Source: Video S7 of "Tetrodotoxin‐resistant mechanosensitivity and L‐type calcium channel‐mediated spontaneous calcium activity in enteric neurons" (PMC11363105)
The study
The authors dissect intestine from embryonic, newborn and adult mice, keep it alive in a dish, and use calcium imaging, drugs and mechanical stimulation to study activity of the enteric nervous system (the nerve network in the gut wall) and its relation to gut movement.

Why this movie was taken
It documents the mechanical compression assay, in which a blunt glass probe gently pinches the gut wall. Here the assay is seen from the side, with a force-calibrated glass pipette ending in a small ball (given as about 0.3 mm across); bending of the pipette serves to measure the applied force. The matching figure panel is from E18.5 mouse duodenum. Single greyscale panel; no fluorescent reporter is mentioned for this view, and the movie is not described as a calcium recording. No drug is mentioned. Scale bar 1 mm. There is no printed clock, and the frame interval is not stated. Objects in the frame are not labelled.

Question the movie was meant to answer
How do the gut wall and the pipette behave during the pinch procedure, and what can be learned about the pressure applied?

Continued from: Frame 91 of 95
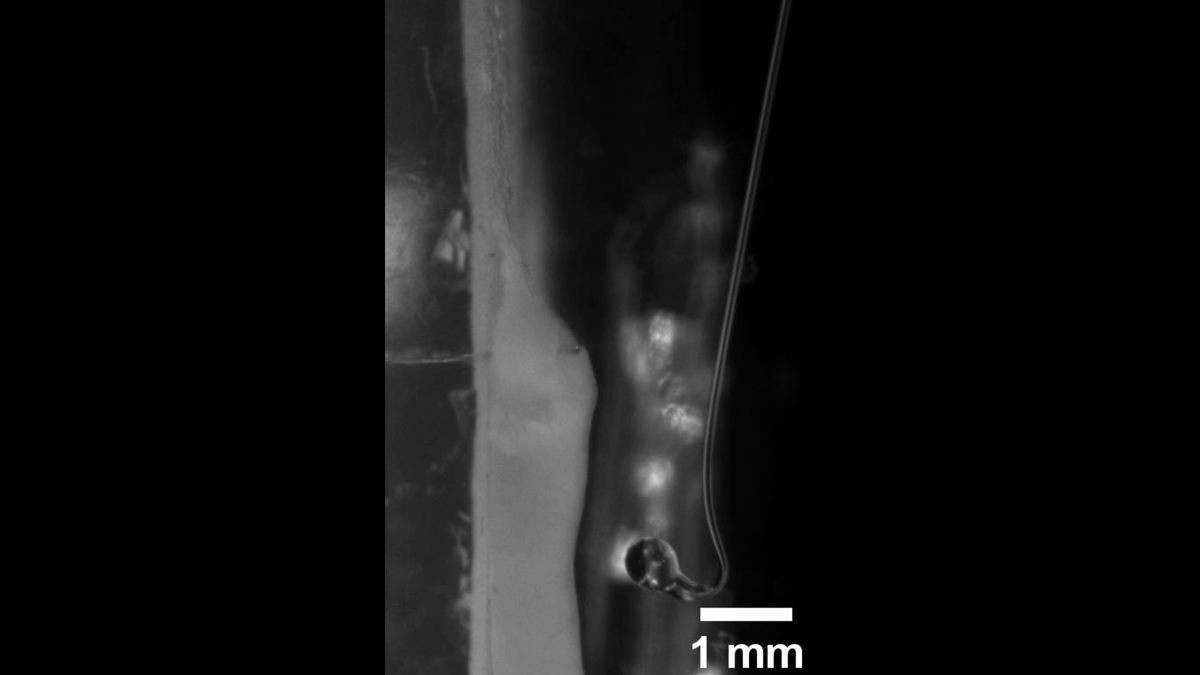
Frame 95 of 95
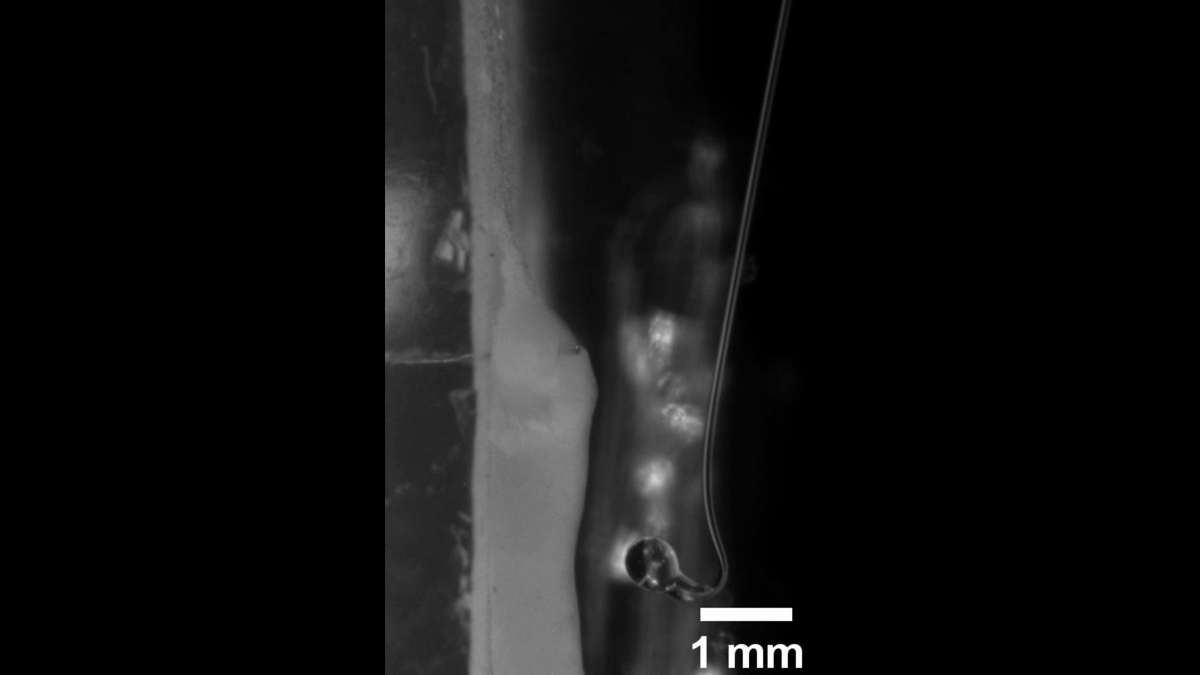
The gut is unloaded and almost still at the end of the sequence, still holding its dent. The deepest part of the serosal edge moves out by less than 0.01 mm over this interval, too little to separate from measurement error. The bulge and flank on the pin side, however, have risen by 0.01 to 0.02 mm since the ball separated, which favours slow passive return of displaced fluid, mucosa and matrix over a growing contraction. Steady or slowly relaxing circular-muscle tone remains possible.

The probe has stopped, back where it stood when the recording began and with its shaft in the unloaded curve, so it cannot be shaping the wall.

Over the whole pinch, the wall yielded broadly, stiffened with depth, pushed back much less on release, clung briefly to the glass as it left and kept a residual dent of about 0.09 mm, with no visible travelling contraction. The roughly 0.42 mm peak lead gives force only with the pipette's stiffness, and pressure only with the changing, partly hidden contact area. Possible shear adds uncertainty. Neuronal responses, and any contraction after this short follow-up, remain untested here.

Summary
The system is an isolated E18.5 gut tube, probably duodenum, whose soft wall resists a glass ball and thereby bends the pipette. Times are frame numbers, because the interval is unknown; the tissue is shown only from 44. The gut was smooth and unloaded at 44–48 and was touched at about 49. By 51 the wall was dented, and it then narrowed, folding around the glass, with yielding still visible 1 mm away on either side. Ball travel past contact reached about 0.66 mm by 71–73, half the tube's width if the ball did not slip. Resistance per unit of travel rose roughly tenfold, probably as the lumen closed and the opposed walls compacted. Load peaked at 71–72. On release the wall pushed back much less than during loading, clung briefly to the glass at about 82, and separated at about 83. A dent about 0.09 mm deep remained at 95, filling slightly if at all. No travelling contraction was visible, and neuronal activity could not be seen.

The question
The movie answers partly. It clearly shows behaviour: the wall yields while the shaft bends, its upper part gaining about 0.42 mm on the ball at 71–72 (compare 44, 51 and 67). Shaft and ball move together before contact (44–48) and after release (83–95), giving a zero-force baseline good to about 0.01 mm.

Pressure is not measured here. Force needs the pipette's stiffness, and the area is partly hidden and growing. The ball measures roughly 0.5 to 0.55 mm, about three times the cross-section of the stated 0.3 mm ball, so full-contact pressure estimates would differ about threefold. Sideways drift (54–67) adds uncertainty. The shaft came within about 0.04 mm of the neighbouring wall at peak, but a gap stayed visible. Peak pressure probably changes less steeply than force.

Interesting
1. The dent outlasts the load (83–95). Displaced fluid, mucosa and crept matrix may return slowly, or circular muscle may hold tone. I am sure of the dent, not its cause. In the companion calcium movie of a pinched E18.5 gut, the enteric network brightens within about a second of the pinch and fades over some 20 seconds, so neurons may well be active here unseen. Longer filming with and without nifedipine or calcium-free medium, plus tetrodotoxin for neural drive, would help separate these.

2. The wall pushes back much less on release: at 0.47 mm depth, shaft lead was about 0.17 mm loading and 0.03–0.06 mm unloading. Roughly half to two thirds of the loading work is not returned, suggesting viscoelastic loss, with fluid expelled from the site. Sensory cells may therefore experience different stress at the same depth. Confidence in the loop is high, in its cause moderate. Recording holder position at several speeds, with holds at depth, would test it.

3. Strain reaches beyond the contact. About 1 mm away the wall moves in by 0.08 to 0.12 mm, and the bulge near the pin by about 0.05 mm at peak, recovering only partly by 81. A pale patch of tissue beside the bulge shifts about 0.1 mm toward the probe side as the pinch deepens and is back by 79, probably moved by displaced contents. Distant neurons could then be deformed directly, mimicking spread through the network; in adult gut, mechanosensitive enteric neurons answer compression and stretch far more than shear (PMC4602087). Confidence in the movement is high, in its neuronal effect low; tracking surface beads during calcium imaging, with tetrodotoxin, would test it.

